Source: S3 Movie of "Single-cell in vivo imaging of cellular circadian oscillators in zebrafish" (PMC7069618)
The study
The authors made a transgenic zebrafish line, Tg(nr1d1:VNP), in which the promoter of the clock gene nr1d1 drives a destabilised, nuclear fluorescent protein (Venus-NLS-PEST). They use two-photon imaging of live larvae to follow reporter expression in single cells during development and under different light conditions.

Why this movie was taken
It is the high time resolution test of the reporter. One larva raised under a 12 h light/12 h dark cycle was mounted in agarose and its pineal gland imaged from the dorsal side every hour for one day, starting at 5 days postfertilization (24 stacks). Green is the reporter. The frame is a 6 by 4 grid, apparently one aligned stack per hour; panel order is not stated for this movie (related movies run left to right, top to bottom). The 75 movie frames appear to step through depth, not time; black panels probably have no image at that depth. No clock, scale bar or z-step is given.

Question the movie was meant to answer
Does reporter brightness in individual pineal cells differ between hours of the day, and do cells behave alike?

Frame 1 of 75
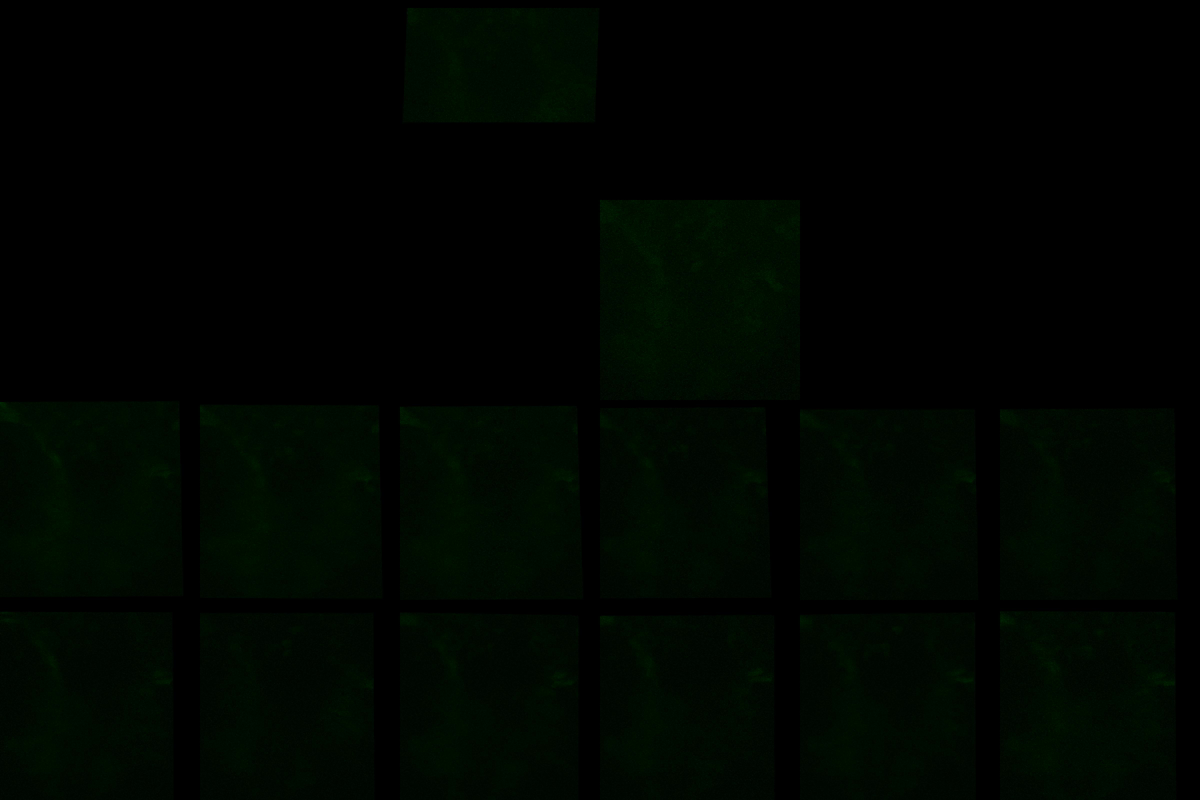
The pineal gland of a zebrafish larva is a small, dorsal forebrain organ that contains its own clock. From other work, its photoreceptor cells sense light directly, keep circadian time and make melatonin at night, while projection neurons carry light information into the brain. In each clock cell, CLOCK and BMAL proteins drive nr1d1, whose product, a Rev-erb repressor, feeds back on bmal1 transcription; light resets this loop each day. Here the nr1d1 promoter drives Venus, which the NLS concentrates in the nucleus and the PEST sequence marks for rapid degradation. Nuclear brightness should therefore follow recent promoter activity, with some lag for synthesis, maturation and decay. Hourly stacks test whether individual cells cycle over the day, and whether they share phase and amplitude.

At this depth, no reporter-positive nuclei can be distinguished. The tissue gives only a weak haze and a few faint streaks, which recur in many panels and so probably mark the same tissue boundary or autofluorescent structure. We are likely at one end of the stack, outside the main group of reporter cells. This darkness says nothing about clock phase, and the black panels simply lack an image here; hours can be compared only once nuclei come into view.

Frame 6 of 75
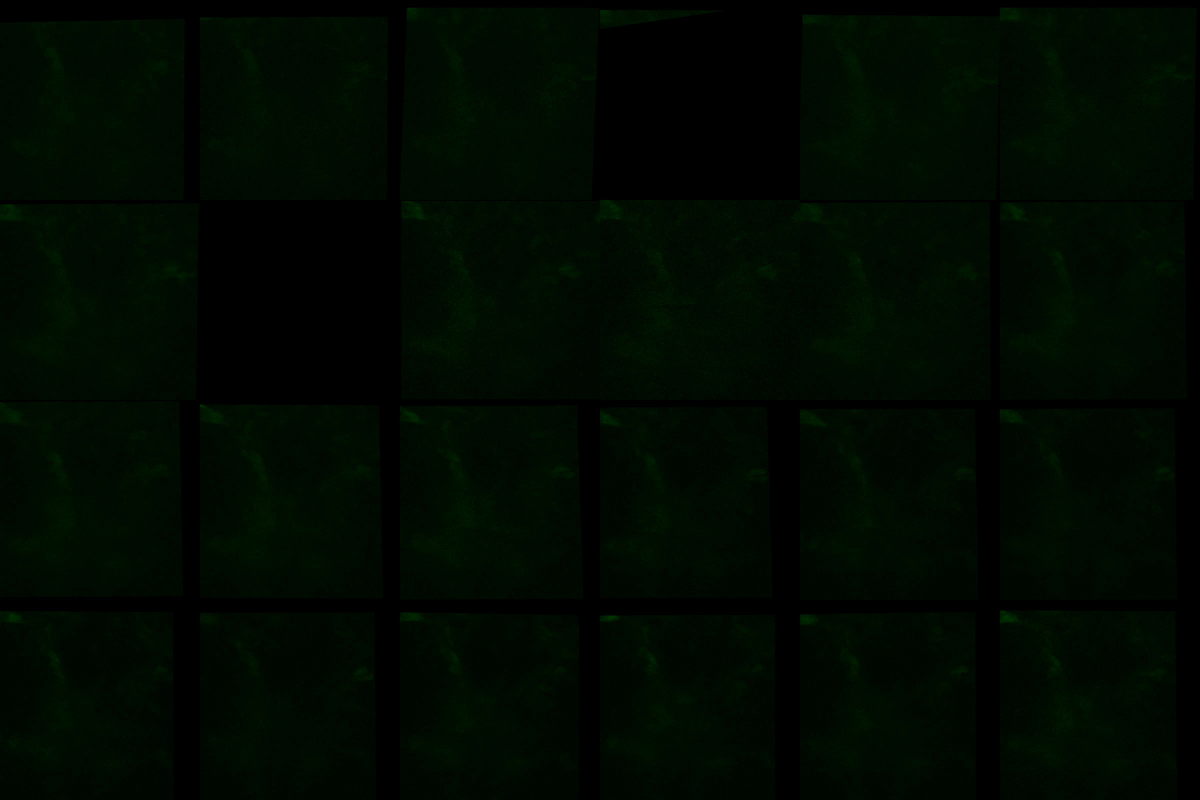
The pineal clock cells are still out of view, so these planes add nothing yet about reporter rhythm. No compact nuclear signal stands out in any panel. The hours that have filled in since the last note did not switch on the promoter; their aligned stacks simply reach this depth later, probably because the larva or the focus shifted slightly between hours. Now 22 of the 24 panels are essentially complete.

The same faint curved streak, and a patch across from it, recur in nearly every hour with only modest differences in strength. A rapidly degraded Venus under a strongly cycling promoter would be expected to differ more across a day, so this supports the earlier reading of a tissue boundary or autofluorescence, though weak, non-cycling expression is not excluded. A corner patch has become clearer with depth in many panels, but it is too diffuse to call a cell.

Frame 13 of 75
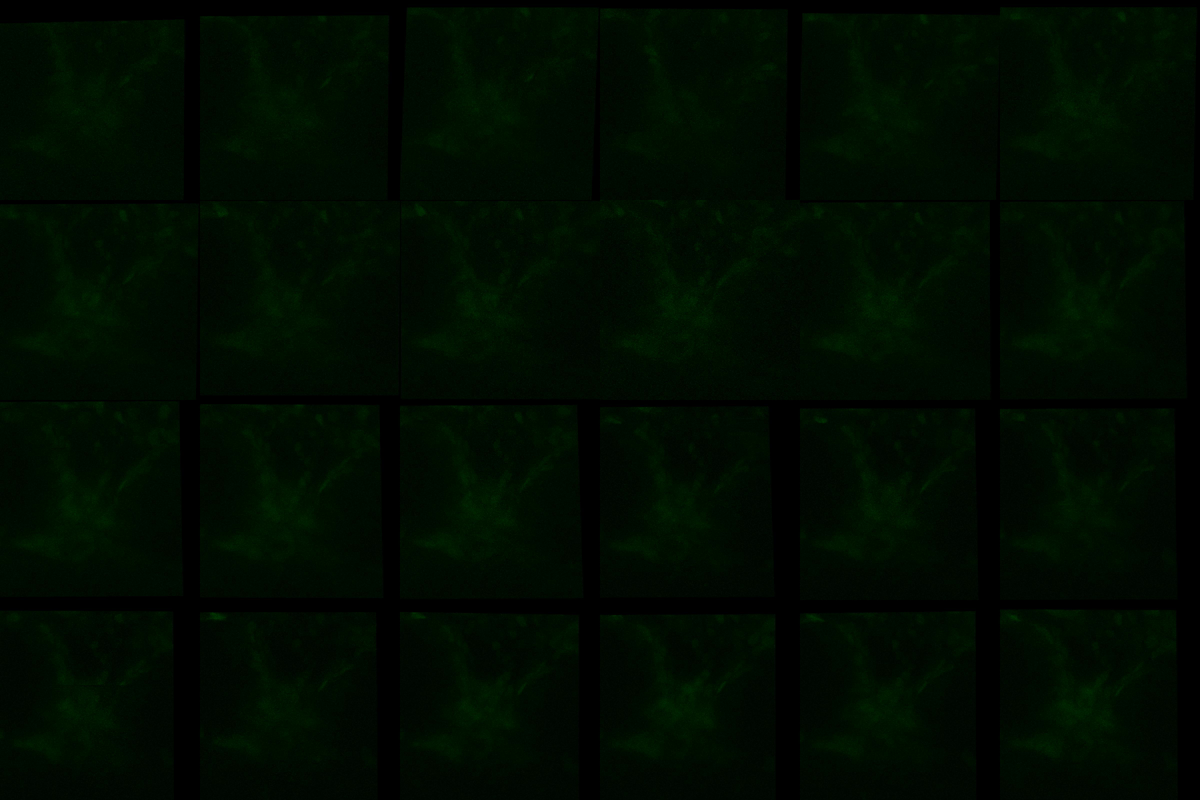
The optical section has now moved into a more structured layer, probably tissue just above or around the pineal, but clock cells still cannot be picked out with confidence. The curved streak and the patch across from it prove to be parts of one branched structure. With depth, two arms converge on a diffuse central patch, in nearly the same form at every hour. This recurrence strengthens the boundary reading, perhaps brain coverings or the seams between neighbouring brain regions. The central haze could also include out-of-focus Venus from pineal nuclei deeper down.

Small, compact spots now appear beside and between the arms in many panels. Some may be the first reporter-positive nuclei, though they are too faint to separate from autofluorescent cells.

All 24 hours now contain tissue. The central patch differs modestly between them, but the two stacks that filled in last are among the weaker, so slight depth offsets could explain this without any change in nr1d1 promoter activity.

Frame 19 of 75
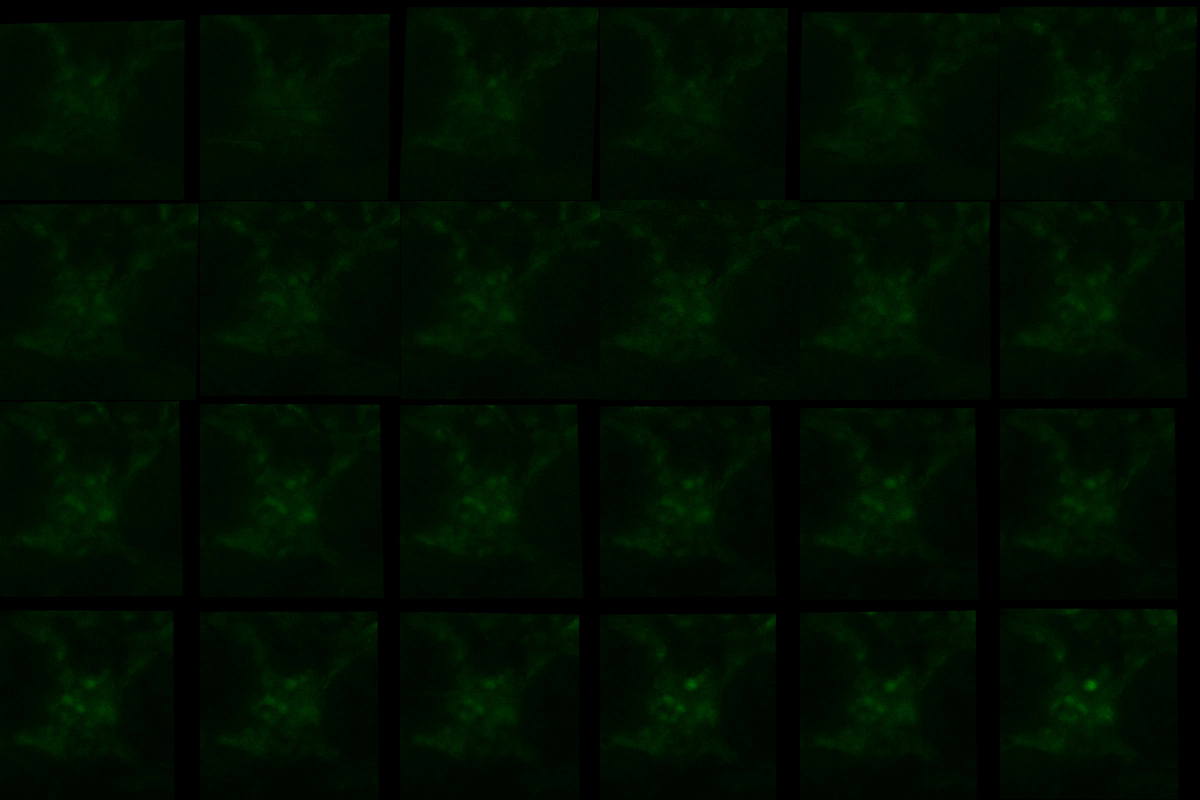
Individual pineal cells are now probably coming into view. The central haze has resolved into a cluster of compact, rounded spots of the size and shape expected for Venus-filled nuclei, supporting the earlier idea that part of it came from cells just below. Spots within the same panel already differ in brightness, so neighbouring cells may differ in nr1d1 promoter activity, though some may only be grazed by this plane.

The hours also diverge: nuclei are faint in the top row and clearest in the lower two, with one bright nucleus standing out in two bottom-row panels. Those two panels also resolved their spots early, and the panel between them is weaker, so depth offset must contribute. If the panels run in time order, the first and last lie 23 hours apart, near the same clock phase, yet differ strongly. A rhythm alone would not predict that; focus drift or a developmental rise in expression could. Each nucleus must be followed through its full depth.

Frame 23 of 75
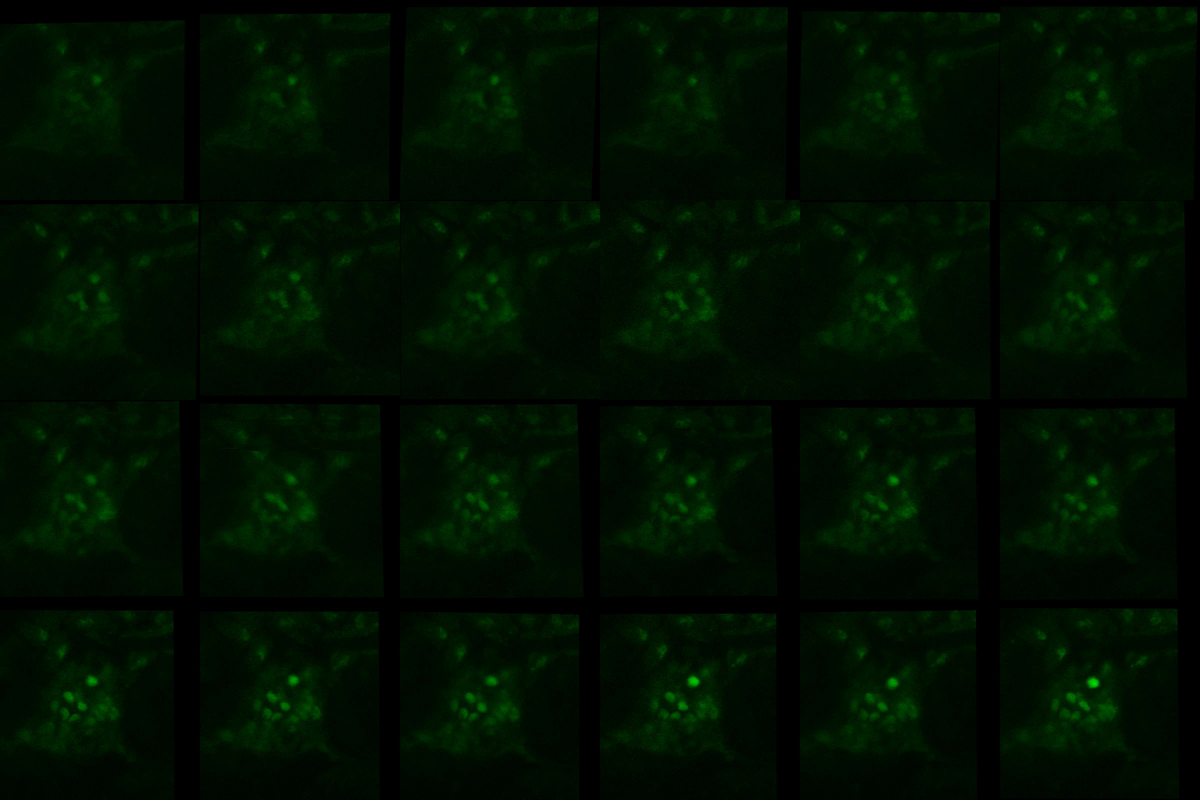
Individual clock-reporter cells are now clear. A cluster of oval bodies, almost certainly Venus-filled nuclei, lies inside the pineal haze in most panels. Some ring a darker centre, which would fit pineal photoreceptors arranged around a lumen, as known from other work, though that identity is a guess here. A brighter nucleus at the cluster's edge recurs in the same position at nearly every hour, so single cells can be followed.

That edge nucleus is dim in the top row and strong in the bottom row, while nuclei in the top row are resolved but weak. Depth offset alone therefore explains less of the difference than before, and stronger nr1d1 promoter activity in the later panels, if they are in time order, is more plausible. Offset still matters: the bottom row's third panel, weak earlier, has caught up. The edge nucleus outshines its neighbours more in some hours than others, hinting that cells differ in amplitude or phase.

The branched structure now partly breaks into separate bodies, so it is not all boundary; some may be cells.

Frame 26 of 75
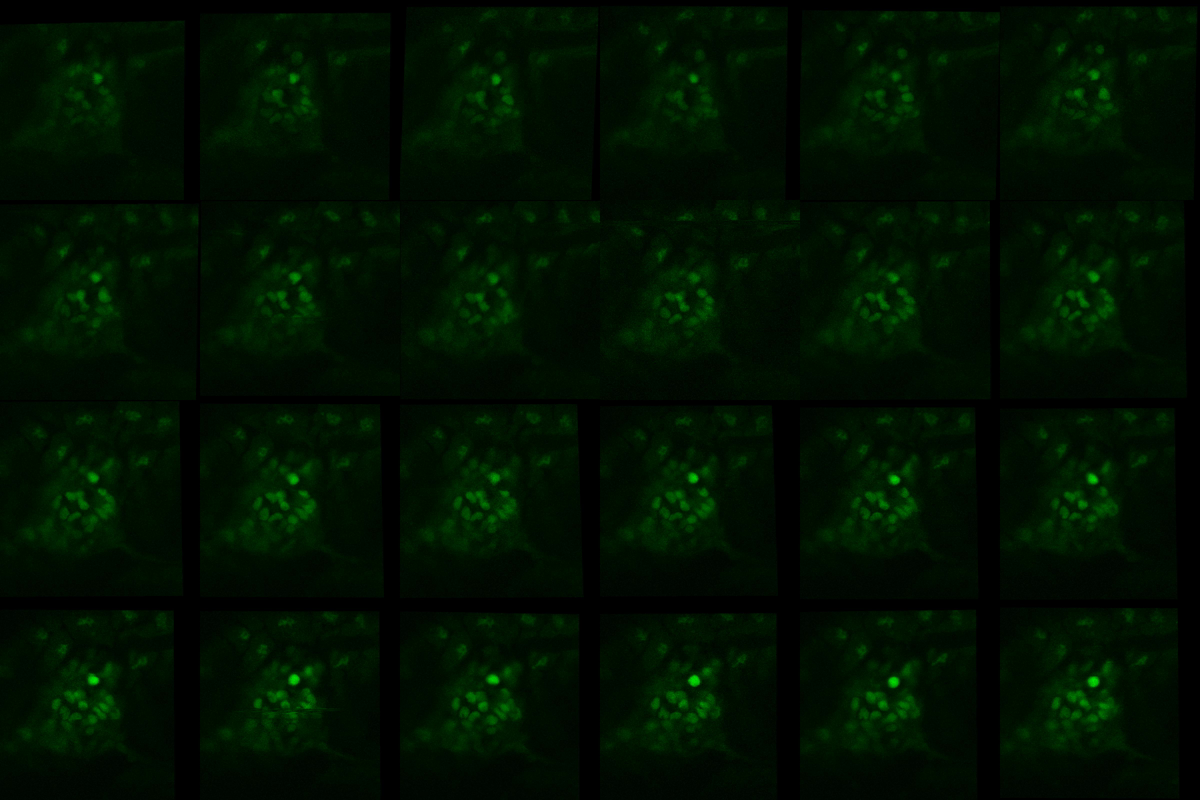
Pineal cells now form a rosette of separate reporter-positive nuclei at nearly every hour, with many elongated nuclei arranged around a darker centre. The arrangement is compatible with photoreceptors around a lumen, but because Venus is nuclear, the dark centre could equally be their own cytoplasm.

Much of the top row has now reached comparable nuclei, yet these remain dimmer than those in the bottom row, with the middle rows between; for rosette nuclei near their middles, typical brightness above background climbs about 1.5-fold from first row to last. Because focus no longer explains most of that gap, lower nr1d1 promoter activity in the top-row hours is more likely. If panels run in time order, Venus production outpaces its decay over much of the day, through clock phase, developmental rise or both.

The edge nucleus is brightest in most panels, so its promoter probably runs stronger than that of the other rosette cells. However, the bottom-row differences in this nucleus have largely evened out with depth, so my earlier hint of hour-to-hour divergence was at least partly focal offset. Independent phases among cells are not yet shown.

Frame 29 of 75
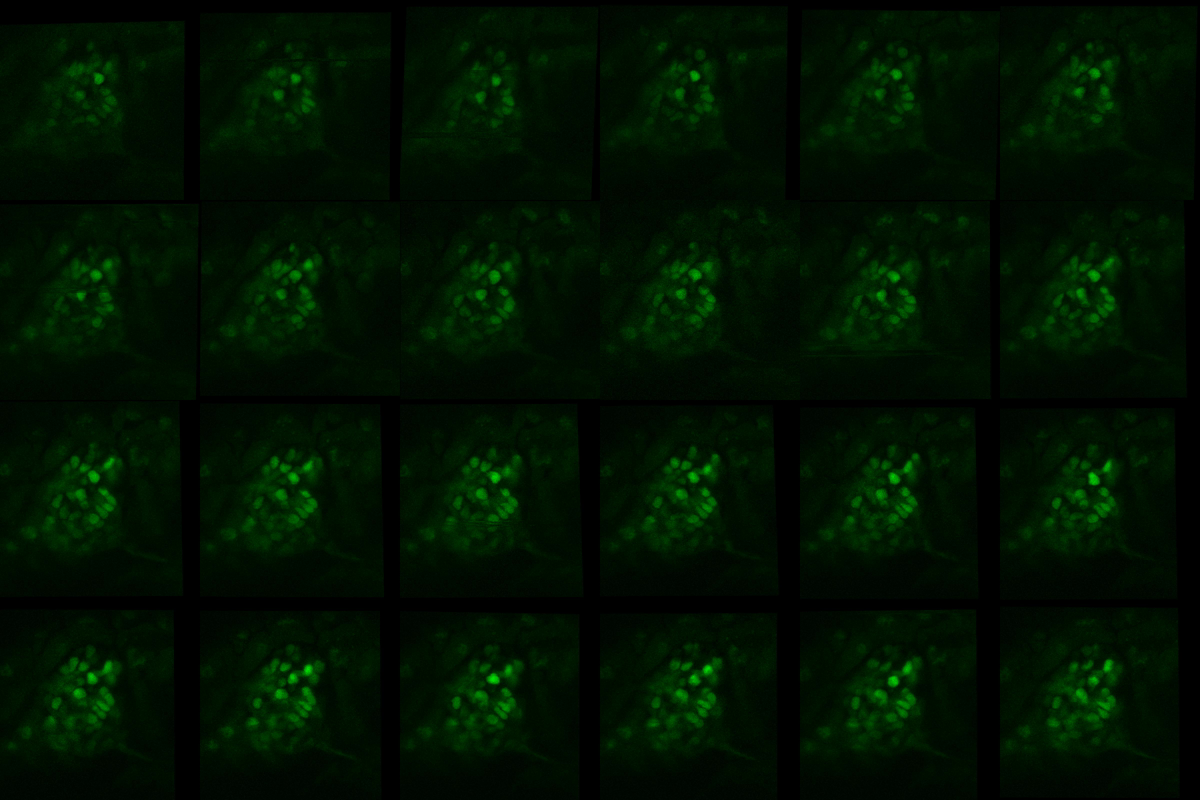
The pineal now shows its densely packed interior: reporter-positive nuclei fill much of the former dark centre and extend toward the side with the edge nucleus, so the gap was shallow at most. If it is a lumen, it does not continue far through these planes. Along one flank, slender nuclei lie side by side, as in an epithelium of elongated cells, which still fits photoreceptors. The scattered bodies outside the gland fade with depth, so they probably belong to a more superficial layer.

The edge nucleus has just passed its brightest plane, which falls at nearly the same depth at most hours, so its dimness in the top row is not missed focus. Several nuclei toward the narrow end now approach it, mainly in the bottom row, while most of the rosette nuclei beside it stay dimmer. It is therefore one high-expressing cell among others, not a unique one.

Top-row nuclei are well resolved yet still dimmer than similar nuclei in the lower rows. The difference spans many cells, favouring a broadly shared change in nr1d1 promoter activity, though unequal excitation or signal loss between hours could also contribute. Brightness still varies between cells within each hour, but phase differences remain unproven.

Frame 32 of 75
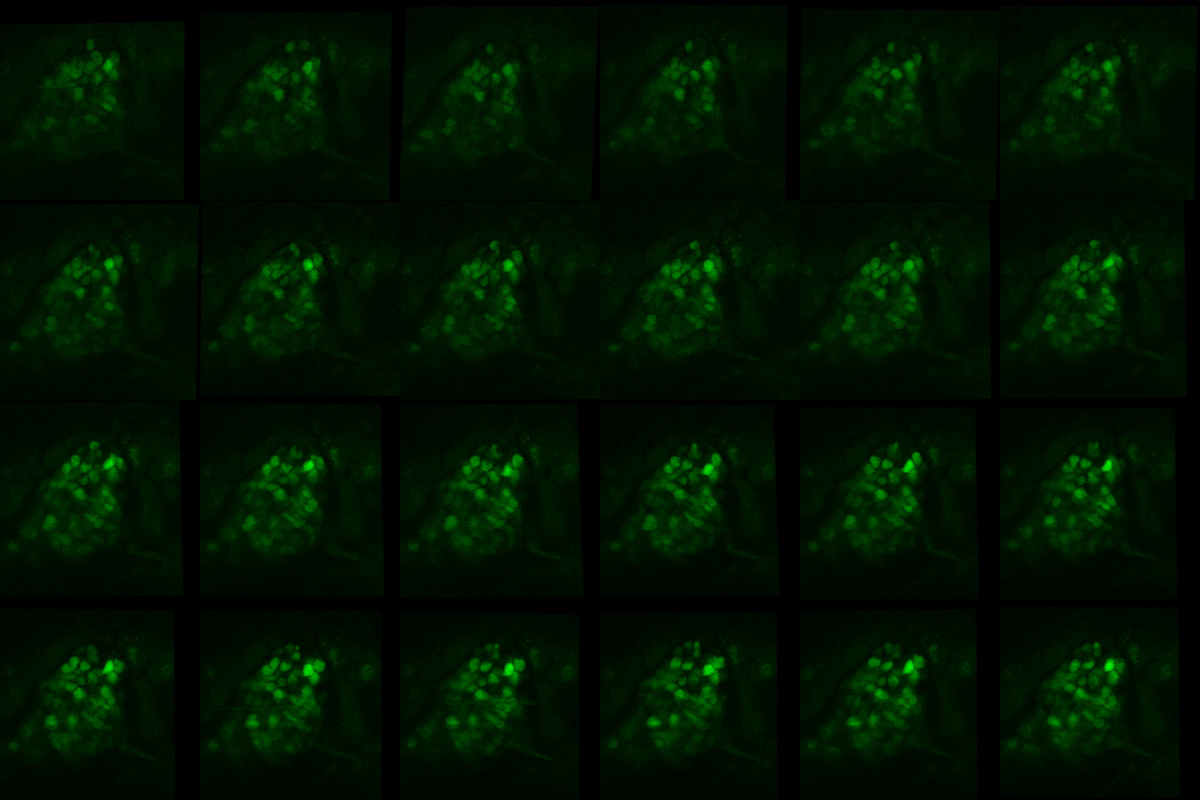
The pineal's reporter-positive cells now divide into a bright group of compact nuclei at the gland's narrow end and a broader body of weaker, densely packed nuclei. The pattern recurs at most hours, so it probably reflects lasting differences in nr1d1 promoter strength or cell type rather than clock phase, though dim nuclei may be only partly in plane. The formerly brightest inner nucleus fades with depth while one at the narrow end's flank takes over, so ranking cells by a single section would mislead.

That flank nucleus is resolved in the top row yet strongest in the lower two, extending the shared difference to another set of cells.

A thin process-like streak at the gland's base now shows at more hours. A neurite, vessel or tissue seam are all possible; nuclear Venus cannot identify it. It too looks fainter in the top row, so unequal depth or signal collection could contribute to the hourly difference.

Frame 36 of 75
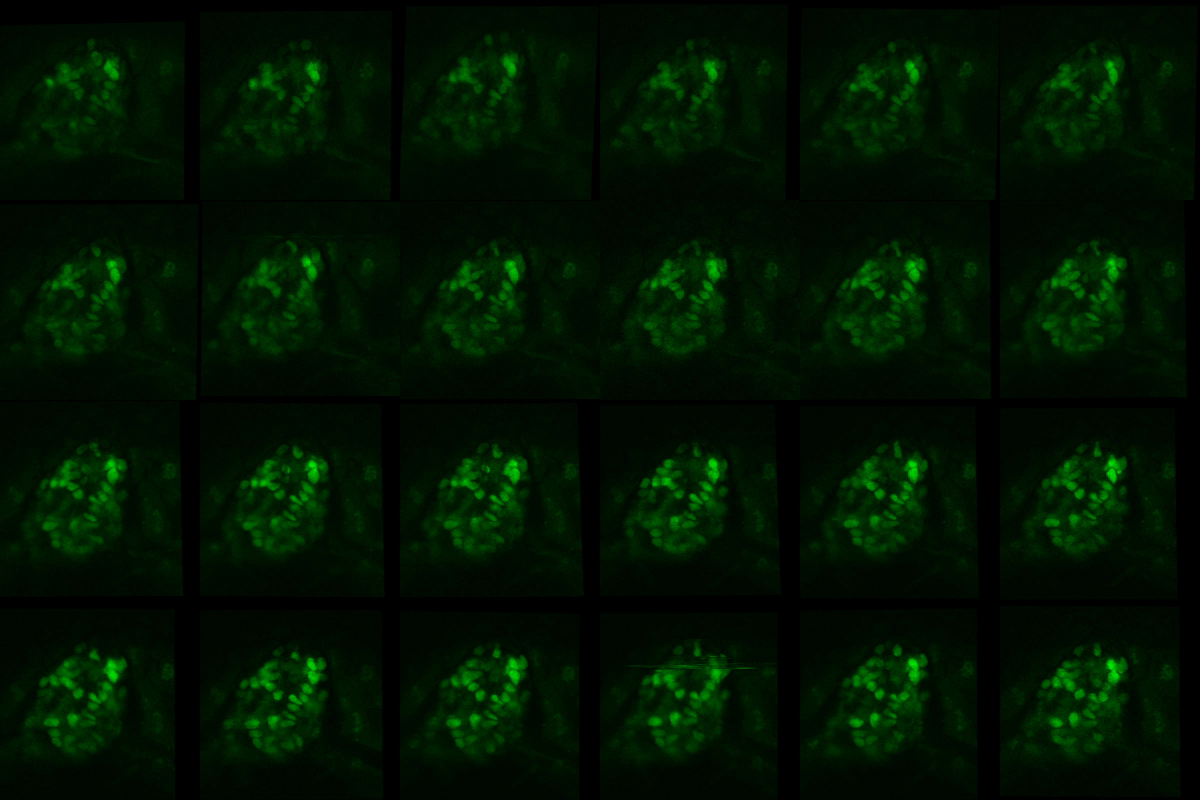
The pineal now reads as an organised epithelium. Slender reporter-positive nuclei stack side by side along the flank below the narrow end, and others border darker spaces inside the gland. The darker spaces need not be a cavity, since the cytoplasm of photoreceptors is also dark with a nuclear reporter. Nuclei in the broad body have sharpened and brightened with depth, so its contrast with the narrow end was partly focal. The narrow-end flank cluster nevertheless stays brightest at most hours, consistent with stronger nr1d1 promoter activity there.

The basal streak, earlier weak in the top row, is now clear in several of those panels while fading lower down, so some top-row stacks lag locally there. The gland itself lines up within about one plane at every hour, including the slender row, yet its nuclei still look dimmer in the top row. A shared change in promoter activity therefore explains that difference better than depth. One bottom-row panel is distorted, possibly by larval movement, so its narrow-end cells cannot be compared.

A speckled round body beside the gland shows that not all outside cells are superficial; its identity is unclear. Tissue there keeps almost the same brightness across the rows, so a general loss of signal in the early panels is unlikely to account for the dim pineal nuclei.

